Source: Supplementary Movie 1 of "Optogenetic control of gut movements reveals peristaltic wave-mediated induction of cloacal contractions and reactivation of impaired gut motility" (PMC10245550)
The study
The authors express channelrhodopsin-2 variants in the gut muscle layer of chicken embryos, by in ovo electroporation at E2.5, and use blue light to try to control movements of the E12 hindgut and cloaca (the posterior orifice of the gut) ex vivo.

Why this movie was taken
It shows a dissected, pinned gut whose hindgut-cloaca muscle layer was electroporated with mCherry alone, without channelrhodopsin. The view is a single greyscale panel; brightness is not an activity reporter. The white outlined rod is the optical fibre, aimed at the middle of the hindgut (the tube); the wide mass at right is presumably the cloaca. Recordings were made before and during stimulation: 470 nm, 20-ms pulses at 5 Hz for 2 s, every 1 min. Two frames per second; printed clock in min:sec. No scale bar is visible.

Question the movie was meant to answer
What movements, if any, occur in the hindgut and cloaca before and during light delivery, and how does their timing and location relate to the light?

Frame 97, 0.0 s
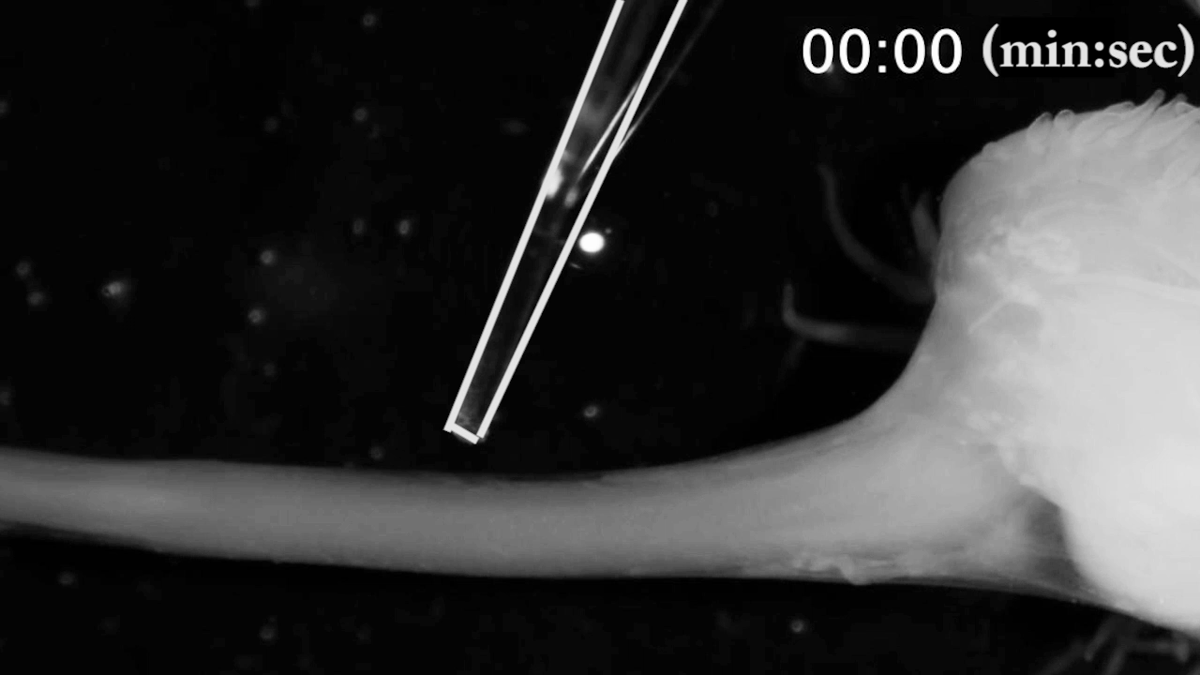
This E12 chick hindgut is a muscular tube opening into the cloaca, the wide, presumably cloacal mass with feather-bud-like projections on its outer skin. Smooth muscle in the wall does the mechanical work: circular fibres narrow the lumen, longitudinal fibres shorten the tube. In other work on chick gut, local contraction does not need enteric neurons even at E12, although those neurons help position where waves begin; E12 hindgut waves run mostly toward the cloaca, and their arrival is closely followed by acute cloacal contractions that pull on the hindgut (PMC8874353). Interstitial cells of Cajal probably set the pace, signalling to muscle partly through gap junctions (PMC12373395).

Here the electroporated muscle carries mCherry but no channelrhodopsin, so blue light has no introduced cation channel through which to depolarise it. The fibre pointing at mid-hindgut therefore tests whether light, heating or electroporation alone provokes movement. Spontaneous waves may still occur, so what matters is whether contractions repeatedly begin at the fibre site just after the pulses.

At clock 00:00 the hindgut seems to be between strong contractions: its calibre is fairly even beneath the fibre and widens smoothly toward the cloaca, without a sharp constriction ring. A single frame cannot exclude weak tone or a passing wave. The opening card labels this recording "Pre-Photo", so no light should be on.

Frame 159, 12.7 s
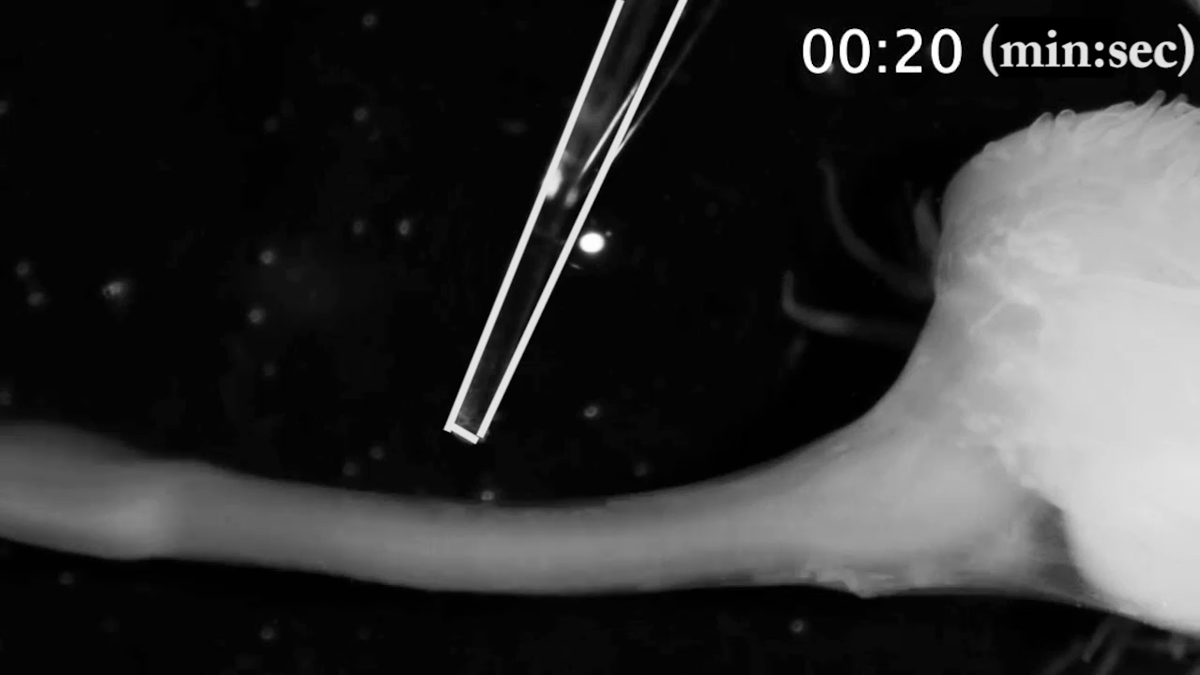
The hindgut leaves its quiet state and a contraction wave runs down it toward the cloaca. The shape barely changes through clock 00:13. A narrowed stretch then appears oral to the fibre at about 00:15, reaches the tube beneath the fibre about 00:17, passes beyond it by 00:18 and is entering the flare toward the cloaca by 00:20. Calibre falls by about a tenth as it passes and does not recover behind it, so circular muscle is probably recruited in sequence, as calcium rises spread between coupled cells, and then holds its tension.

Ahead of the front the still-relaxed tube sags away from the fibre, by about a quarter of its own calibre at the most, perhaps because it is being filled and pushed. From 00:19 the most oral visible segment widens, to roughly one and a half times its resting calibre by 00:20. Luminal fluid flowing back into relaxed gut could do this; its blurred margin suggests that the segment may also be lifting or turning.

The cloaca has moved only slightly, so strong contraction has not visibly spread to it. This recording precedes stimulation and the muscle has no channelrhodopsin, so narrowing near the fibre here is spontaneous and begins on its oral side.

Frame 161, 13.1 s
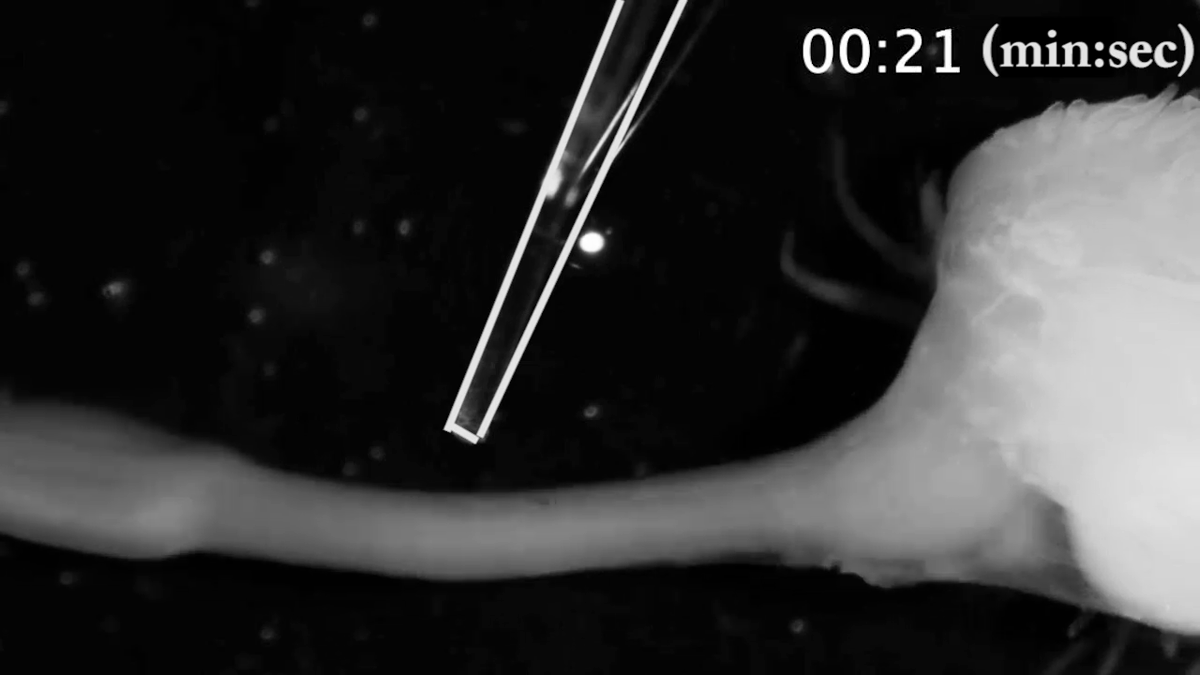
The cloaca now contracts sharply, about a second after the hindgut wave reaches the flare. Between clock 00:20 and 00:21 the cloacal tissue beside the junction shifts by about a tenth of the hindgut's calibre, its attached filaments swing, and the junction is carried slightly away from the tube. In the same half-second steps the hindgut is jerked along its whole visible length: the sag beneath the fibre is partly taken up and the oral end moves with it. Such near-simultaneous movement is too fast for the travelling front and looks like a pull. Hindgut shortening should draw the junction toward the tube instead, so active cloacal contraction is likelier, as in other E12 hindguts where cloacal contractions tug the tube when a wave arrives (PMC8874353).

The flare narrows abruptly by about a fifth, while calibre beneath the fibre hardly changes. Circular muscle at the cloacal end is probably tightening as the wave arrives, and stretch from the cloaca may add to it. The step beside the wide oral segment moves toward the cloaca and that segment widens further, partly because the tube is being displaced.

This happens before any stimulation, so the hindgut and cloaca can produce the whole sequence on their own.

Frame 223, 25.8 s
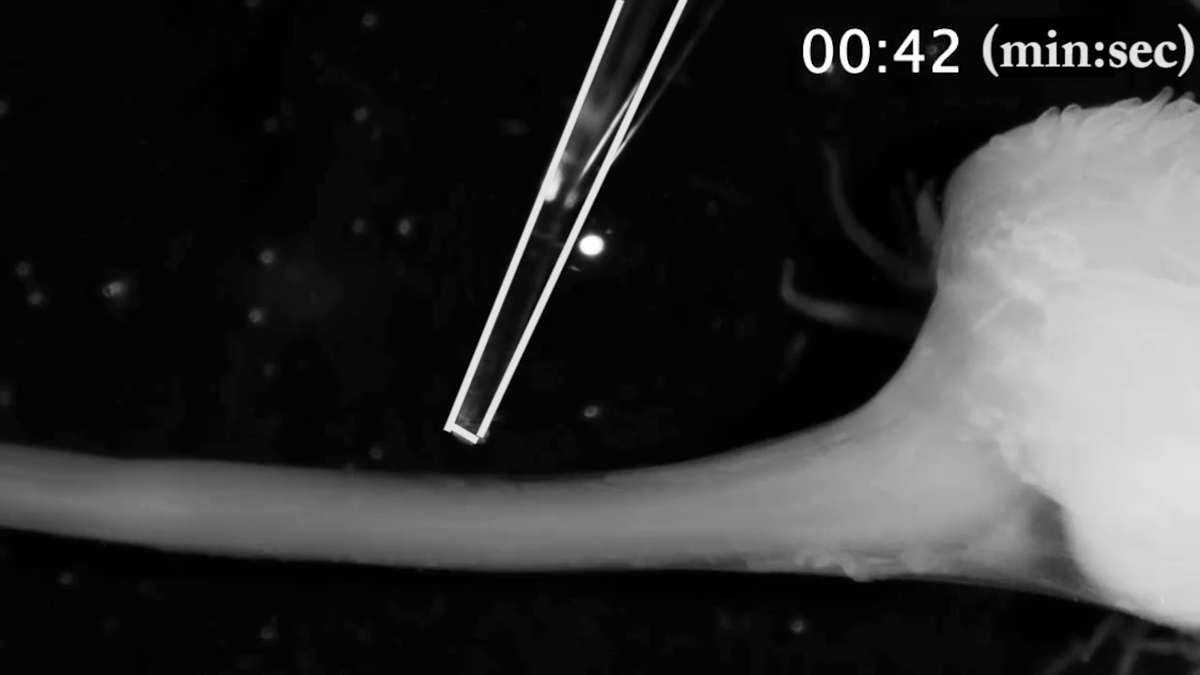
The cloaca and hindgut reach the peak of their contraction and then relax. Cloacal tissue beside the junction keeps moving until about clock 00:23 to 00:25, to nearly a fifth of the hindgut's calibre from where it began, and then drifts back slowly; by 00:42 it has recovered only about half of that distance. A sustained cloacal contraction that relaxes over tens of seconds would do this.

The hindgut recovers unevenly. It sags a little further from the fibre until about 00:25 as the pull eases, the flare widens again by 00:28, the swollen oral segment shrinks until its step is nearly gone by 00:31, and the sag straightens through 00:36. Falling calcium probably lets circular muscle release the cloacal end, while luminal fluid redistributes as the pressure difference fades; active narrowing of the oral segment could also shrink it.

Calibre beneath the fibre remains several per cent below its resting value at 00:42, so circular muscle there probably keeps some tone long after the front has passed.

No second wave enters by 00:42, consistent with intermittent spontaneous motility.

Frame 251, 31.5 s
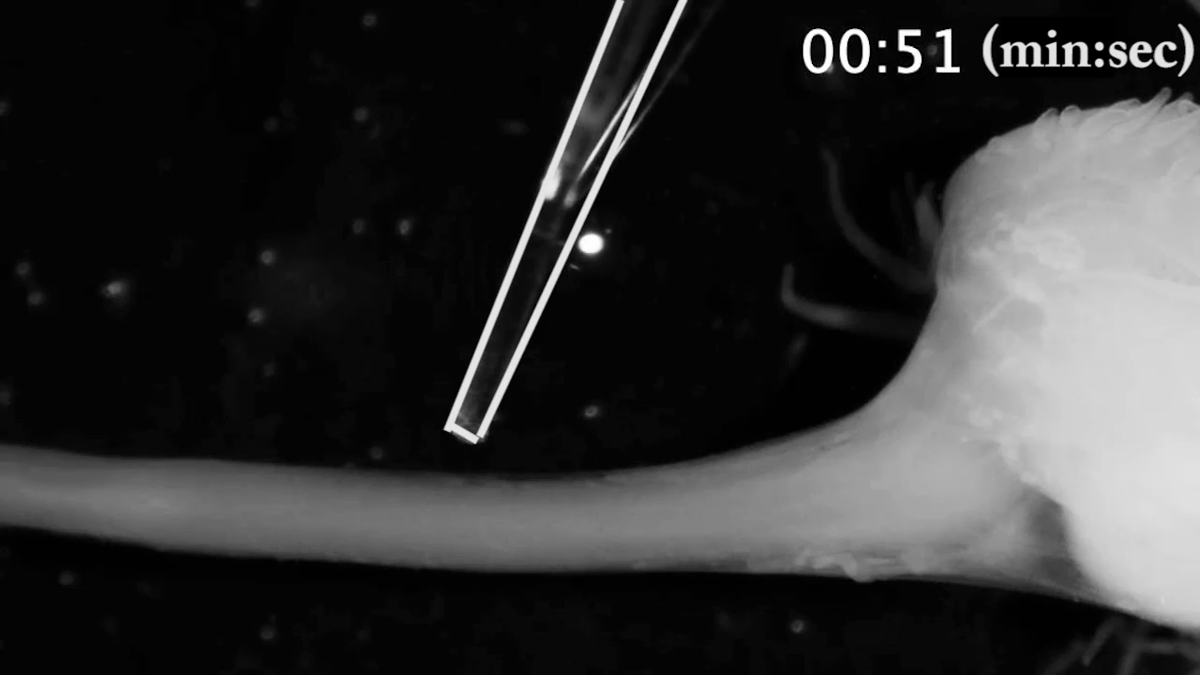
The hindgut stays relaxed between bouts. From clock 00:42 to 00:51 no constriction forms, calibre beneath the fibre changes by only about two per cent, and the flare holds its width. The cloacal tissue and its filaments still creep back toward their starting place, and the oral segment slims a little further, so the recovery has slowed to a long tail rather than stopped. Muscle tone is probably falling slowly, with calcium too low or too poorly synchronised between cells to produce a visible contraction. Small local calcium events could still be present, since nothing here reports activity.

The earlier wave crossed the tube in several seconds, whereas this quiet state lasts at least nine seconds. That fits intermittent, self-generated motility in which a bout is followed by a rest while pacemaking or excitability builds up again, although one bout cannot establish a rhythm. No light is being given, so the stillness describes the gut's own rest.

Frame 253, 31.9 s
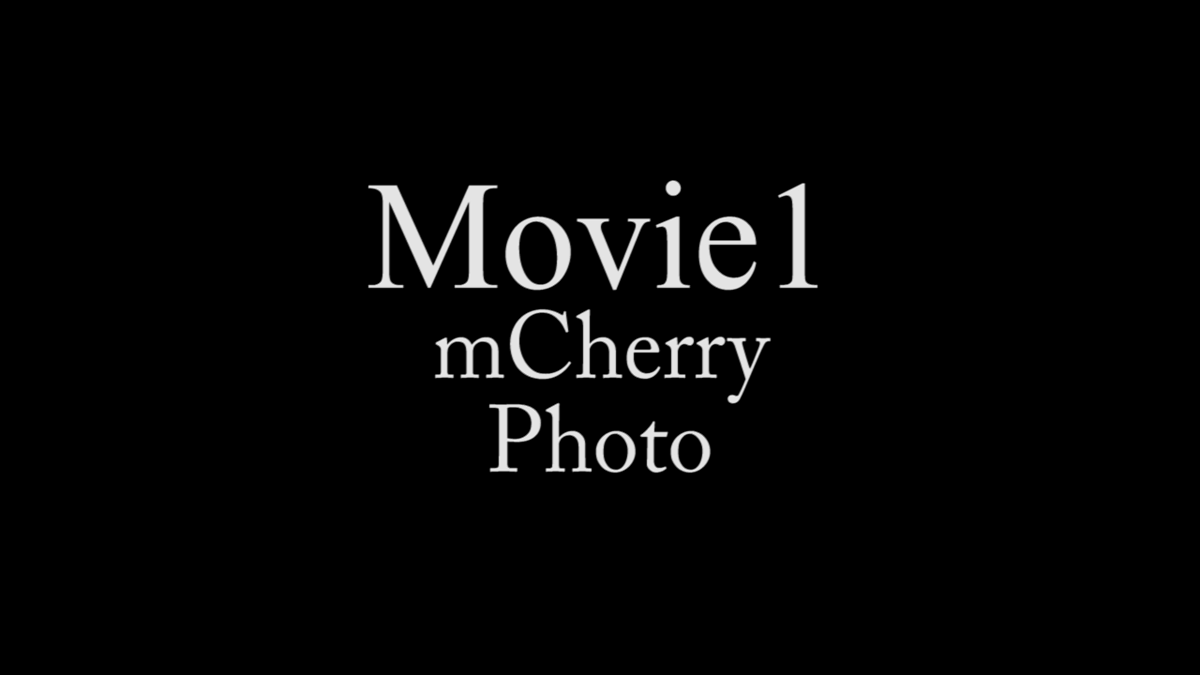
The hindgut is still at rest when this recording ends: the tube, its flare and the cloacal margin do not move before a title card reading "mCherry Photo" replaces the view. The card confirms mCherry-only muscle and introduces the photostimulation recording.

The recording that has just ended carried a "Pre-Photo" card, so the hindgut wave that appeared by 00:15 and the cloacal contraction that followed it arose without light. The embryonic muscle and its pacemaking cells can generate the whole sequence on their own, and a wave can pass the fibre site by its own route.

The useful comparison now is whether bouts become locked to the once-a-minute trains or start at the fibre. Without channelrhodopsin, none should be driven through that channel, though spontaneous bouts could still coincide with light. The card hides the gut, so any elapsed interval between recordings is unknown.

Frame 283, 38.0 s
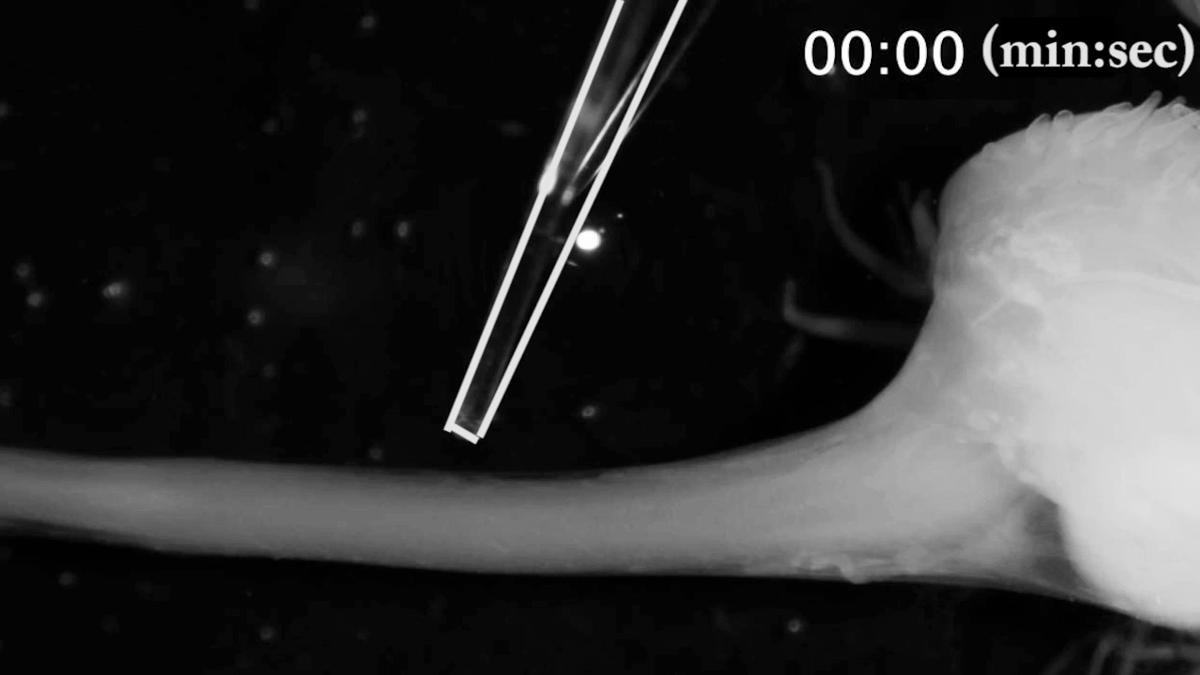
The hindgut begins the second recording, presumably the photostimulation one, in a state resembling rest: its calibre is fairly even beneath the fibre, it flares smoothly into the cloaca, and it has neither the swollen oral segment nor the sharp step seen during the earlier bout. Circular muscle is probably at low tone along this stretch, with no strong calcium-driven contraction under way, though one frame cannot exclude a slow wave or weak tone.

The clock restarts at 00:00, which supports a separate recording, so nothing can be said about bouts in the gap. That matters because a recent bout could leave muscle and pacemaking cells less excitable, whereas a long rest could leave them close to firing spontaneously.

No light pulse is evident yet. mCherry is not an ion channel, so any direct effect of 470-nm light would have to come from heating or the tissue's own light sensitivity. A bout soon after a single train could still be coincidence; repeated locking to trains would be more telling.

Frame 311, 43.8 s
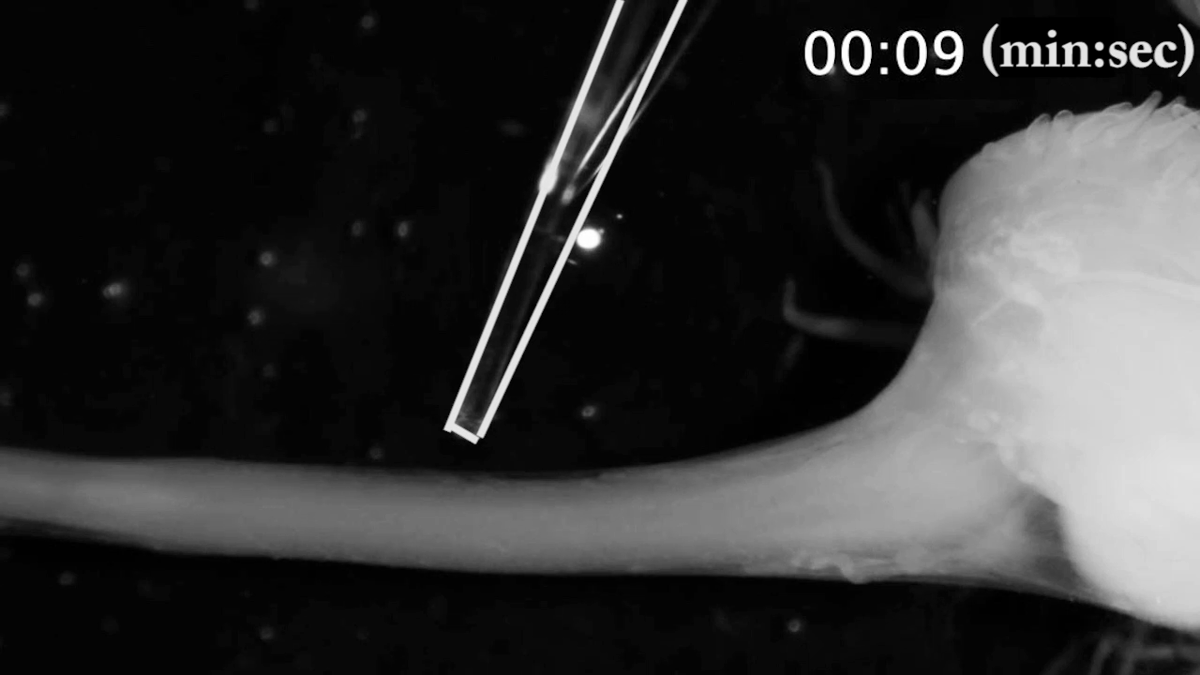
The hindgut stays at rest through the first nine seconds of this recording. Calibre beneath the fibre, the flare into the cloaca and the cloacal margin all hold steady from clock 00:00 to 00:09, with no constriction ring, bowing or oral swelling. Circular and longitudinal muscle are probably still at resting tone, with any calcium activity too weak or too poorly synchronised between cells to move the wall.

This does not yet show that the tissue ignores blue light. No flash is evident at the fibre tip, but 20-ms pulses could fall between exposures or be filtered out, so the muscle may or may not have been illuminated. The quiet is also unremarkable in itself, because in the first recording the gut stayed still for about 13 seconds before its spontaneous bout.

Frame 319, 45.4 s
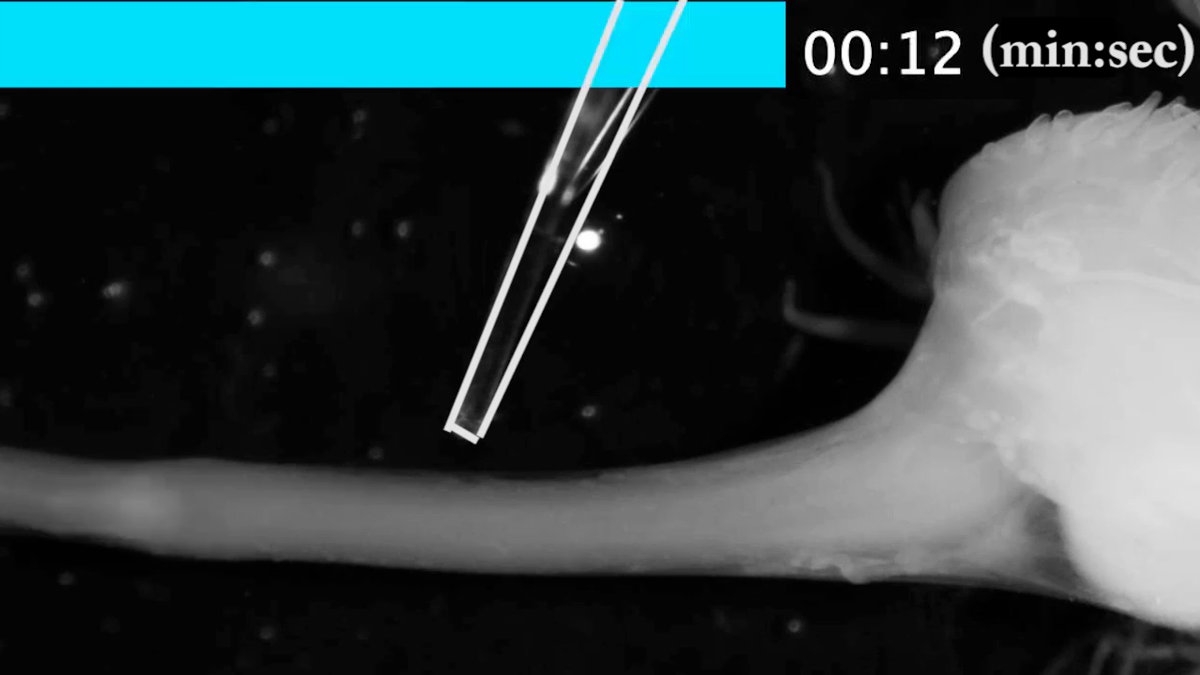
The hindgut meets its first marked light train and does not contract at the illuminated site. The on-screen stimulation bar appears at clock 00:10 and persists to 00:12, matching a 2-s train, and the fibre tip flashes at least twice, so light is very likely emitted. Calibre beneath the fibre, the flare and the cloacal margin hold steady. This makes the quiet up to 00:09 a pre-light baseline, not a possible missed response.

Movement does begin at the oral end of the visible tube, well away from the fibre, and it starts slightly too early to be caused by the light. Late in 00:09, about half a second before the bar appears, the bright axis of the most oral gut breaks up and its wall shifts. A slight waist forms there during the train, and by 00:12 a shoulder stands beside a brighter patch, probably wall bunched by tightening circular muscle, or displaced luminal contents. This may be the leading part of a spontaneous wave entering from more oral gut.

Both the place and the order argue against direct excitation, and this muscle has no channelrhodopsin to depolarise it. The lead rests on only one sample at two frames per second and on the bar being correctly timed, so an influence of light on the growing contraction is not wholly excluded.

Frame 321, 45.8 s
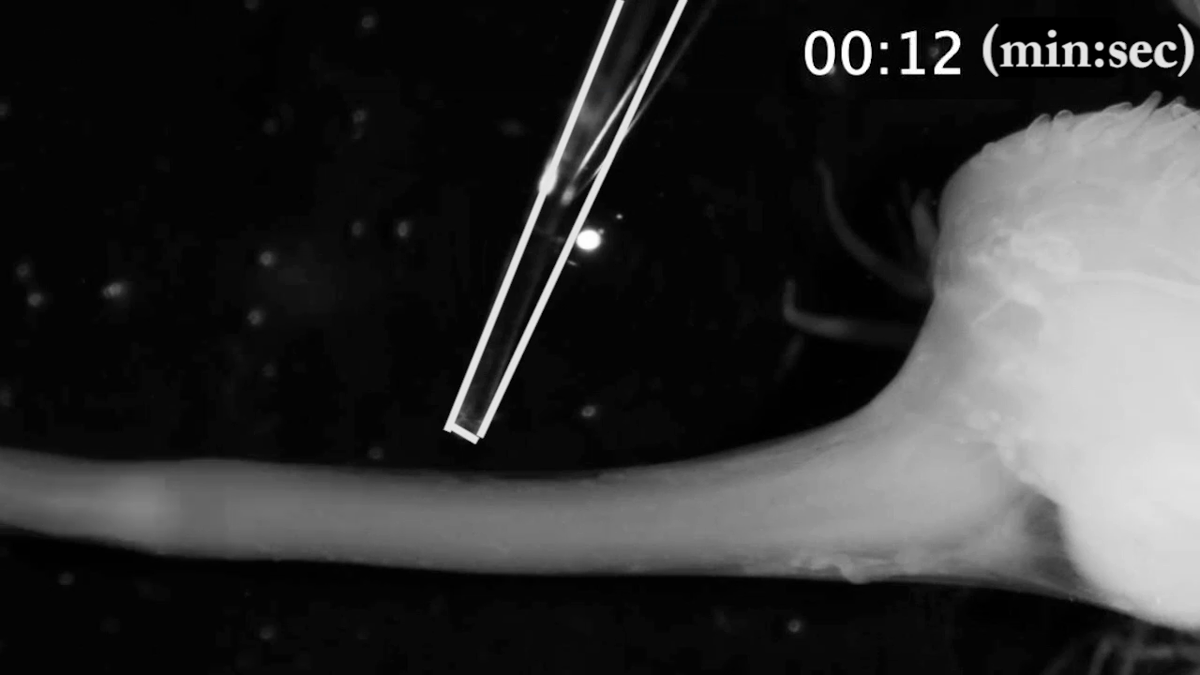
The hindgut continues its oral-end contraction as the stimulation bar disappears at clock 00:12, while the muscle beneath the fibre still does not constrict. In this half-second step the narrowed oral stretch becomes slightly more distinct from the wider tube beside it, and the brighter patch gains a sharper edge on its cloacal side. Circular muscle is probably still tightening there as calcium rises in coupled cells, pressing the wall or luminal contents against relaxed gut ahead. Longitudinal shortening could also bunch the wall.

The step does not clearly advance toward the fibre, so this may be a wave arriving from more oral gut or a contraction growing in place. The flare and cloacal margin hold steady, so neither the train nor its end has produced a visible response there. Smooth muscle can contract seconds after excitation, however, so a delayed response at the fibre is not yet excluded.

